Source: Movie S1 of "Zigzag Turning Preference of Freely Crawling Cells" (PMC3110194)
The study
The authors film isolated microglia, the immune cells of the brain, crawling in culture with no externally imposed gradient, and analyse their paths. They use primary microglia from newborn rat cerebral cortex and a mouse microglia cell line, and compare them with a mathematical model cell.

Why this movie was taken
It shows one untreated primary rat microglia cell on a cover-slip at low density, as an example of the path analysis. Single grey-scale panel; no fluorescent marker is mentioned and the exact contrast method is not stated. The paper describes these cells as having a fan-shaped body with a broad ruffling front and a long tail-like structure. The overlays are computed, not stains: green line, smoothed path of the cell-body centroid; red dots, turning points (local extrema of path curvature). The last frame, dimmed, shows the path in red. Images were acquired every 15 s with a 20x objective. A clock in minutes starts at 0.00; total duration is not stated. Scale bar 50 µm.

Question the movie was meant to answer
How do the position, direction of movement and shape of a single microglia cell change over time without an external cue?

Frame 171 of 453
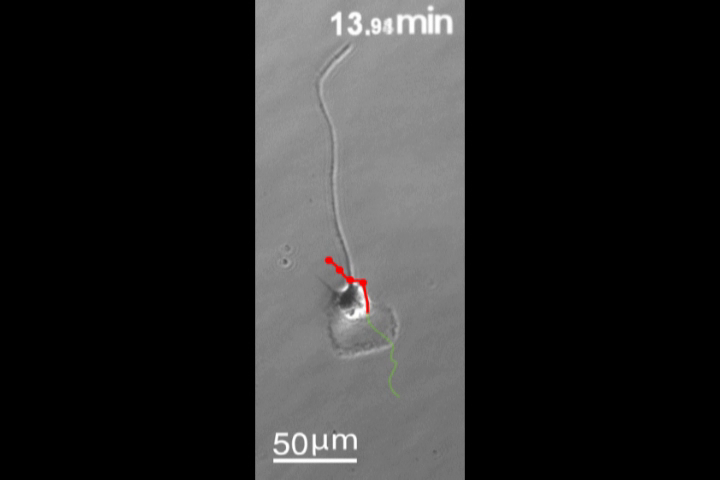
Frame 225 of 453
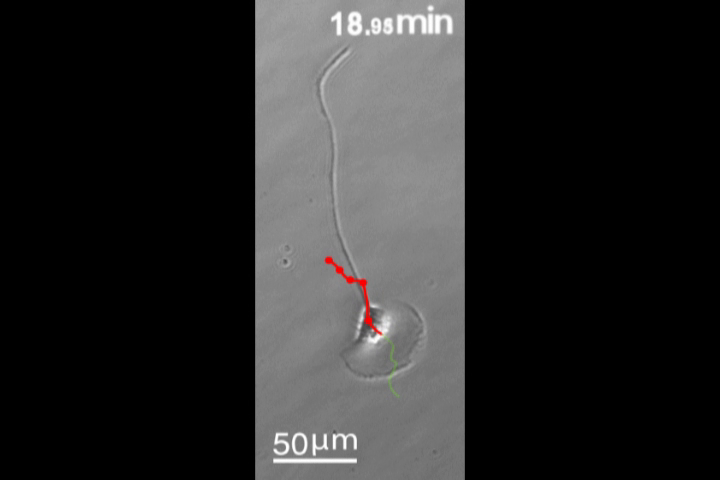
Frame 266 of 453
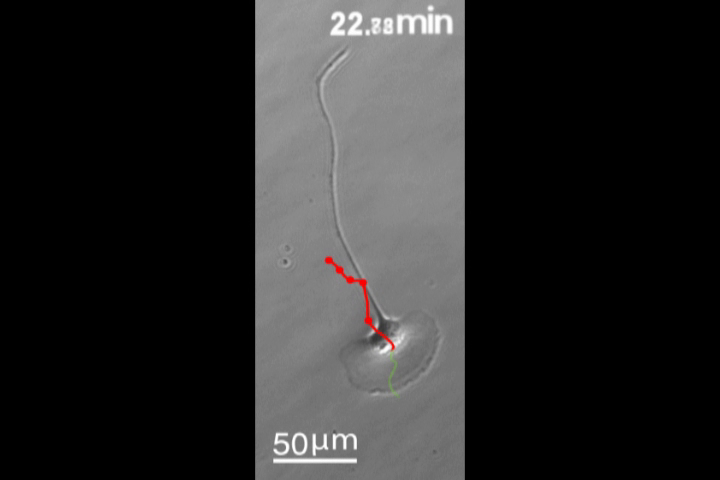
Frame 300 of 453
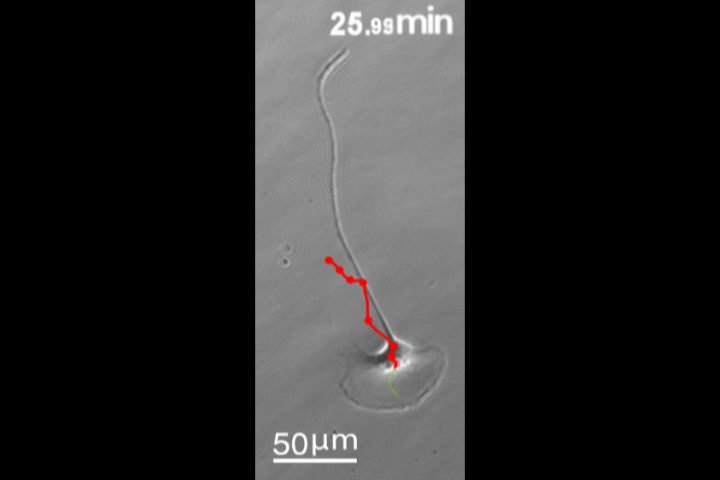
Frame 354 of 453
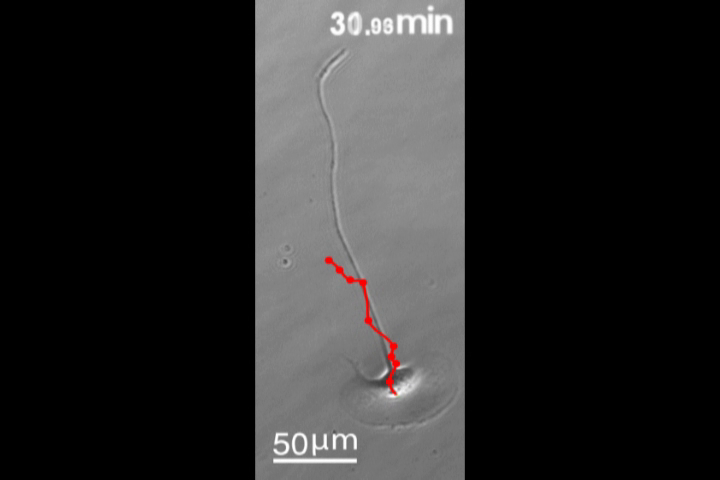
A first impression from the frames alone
The larger turns may be nearly evenly spaced in time and distance once one small wiggle is set aside. Seen in frames: the third, fourth, fifth and eighth turns fall near 10, 16, 22.7 and 29 min, so the gaps are roughly 6, 6.7 and 6 min. Measured between marked dots, the path lengths are about 23, 22 and 23 µm. The sixth and seventh marks interrupt only the last leg, displacing the path about 3 µm or less from a straight line, and alternation in turn sense survives if they are removed as a pair. The notes called the spacing uneven because all marks were counted equally. Inference: a slow left-right switching process of about 6-7 min per leg, or about 12-13 min per full cycle, may lie under faster, smaller fluctuations. Removing the pair is post hoc, three gaps are few, and the first two marks do not fit the spacing.

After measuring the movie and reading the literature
Crawling cell's even turn spacing is not established
In the one microglia filmed, four of eight marked turns can be picked to look evenly spaced, but the turns left out are no gentler, and neither an independent track nor the authors' own plotted turn times shows a fixed 6-7 minute beat.

The tests this claim most needs cannot be run: there is one cell, 33 minutes and no other movie. No rule for a 'larger turn' was set in advance. What follows concerns that cell only.

The claim is that this microglia, once a small wiggle is set aside, turns left and right about every 6-7 minutes and 23 µm. The numbers are accurate readings of the overlay: gaps of 5.8, 7.3 and 5.7 min, legs of 23.1, 22.1 and 23.1 µm, from four of eight marked turns. The clock and stage are sound.

The choice of turns is the weak point. The two dropped turns bend by 41 and 50 degrees, more than the 37 degrees of one that was kept. They are small only in sideways displacement: a 3-4 µm rule does select the reader's turns, while 1-2.5 and 5 µm rules do not. Given freedom to drop a pair, random intervals give three gaps as even in time in 26% of simulations, though only 1-5% when length must match too.

I tracked the body without the overlay at 135 times. Broad turns agree with marks 3, 4 and 5, then part from mark 8. Gaps depend on smoothing: 1.75-14 min with a 5-min window, 5.75, 5.25, 8.0 and 9.75 with a 10-min window, 6.5, 5.5 and 7.5 with a 13-min window.

The authors plot this trajectory in Fig. S5. Marks 3, 4 and 5 sit near 91.0, 94.5 and 96.0 min, and mark 8 is not reached by 100; the 'wiggle' marks are among the sharpest. The matching is my inference. S5 covers 15 min and the movie 33, which I cannot reconcile.

Across eight primary cells the paper reports near-Poisson turns averaging 1.9 min, and direction autocorrelations share no slow rhythm, although one curve undulates. Later work agrees on about 2 min.

Some results go against my reading. With broad smoothing, simulated zigzag walks built on the paper's turn statistics reach the real number of turns in 2-26% of runs, and equal evenness as well in 0.3-3%. Persistent walks behave alike. These windows were chosen afterwards, and at 5 min the excess vanishes (18-42%). Planted rhythms are detected in 13-61% of runs, so power is limited.

Seen: alternating turns, already published. Not established: an even beat. Untested: any mechanism. A slow, irregular alternation stays possible.

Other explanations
1) True slow left-right clock, 12-13 min cycle: about 6%. For: overlay evenness; the low null rates above. Against: independent gaps 5.3-9.8 min and uneven S5 gaps; no rhythm shared by the 8 primary cells in Fig. 2D, though one of 8 curves dips near 9 min and rises by 12 (by eye). 

2) Slow but irregular alternation above the published few-minute turns: about 14%. For: five alternating broad turns. Persistent random walks reach that count in 4-29% (7.75 min) or 0.3-10% (10.25 min), with equal or lower CV in 2-7% or 0.2-4%. Zigzag run-and-turn walks: 9-26% or 2-11%, joint 1-3% or 0.5-3%. Planted 12.5-min rhythms pass the same joint test in 34-61%, and 13-15% at 12.75 min, so the test has limited power. Against: one cell; windows and threshold chosen after seeing the track; absent at 5.25 min. 

3) Smoothing imposes the spacing: partly. Random-walk median CV falls from about 0.37 (7.75 min) to 0.16-0.24 (12.75 min), but smoothing alone seldom gives as many alternating turns. 

4) Drift or repeated frames: excluded.

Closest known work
Nearest: PMC3110194 (opened), same cell and same turns, alternation already reported, intervals near Poisson. Left as new only a possible slow alternation, unproven. 

PMC6705860 (opened at passages): same group, microglia, inter-turn 1.82 ± 0.69 min, run pulses and dorsal actin waves about 2 min; no 6-7 min leg in the passages read. 
PMC2358978 (opened at passages): Dictyostelium zigzag, exponential intervals without correlation, heading oscillation 2-3 min; other cell, faster. 
PMC2581918 (opened at passages): regular shape oscillation of 2.5-3.5 min in some Dictyostelium; a true rhythm, other cell, shorter period. 
PMC3310873, PMC2668753: search openings only, alternating pseudopods in Dictyostelium.

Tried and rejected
First segmentation lost the lamella after about 25 min, replaced. First null run returned nothing, redone. No angle threshold yields the reader's set. Tail-removal radius 9, 14, 18 px changed broad turns little, except that at 9 px the first (3.5 min) is missed. Zigzag null built from the paper's own turn statistics was added at the check; it did not remove the slow alternation. Cannot be run: more cells, a threshold fixed in advance, hours-long tracks, fixed time versus fixed distance. Searches for a slow turning rhythm found none; keratocyte search missed its target.

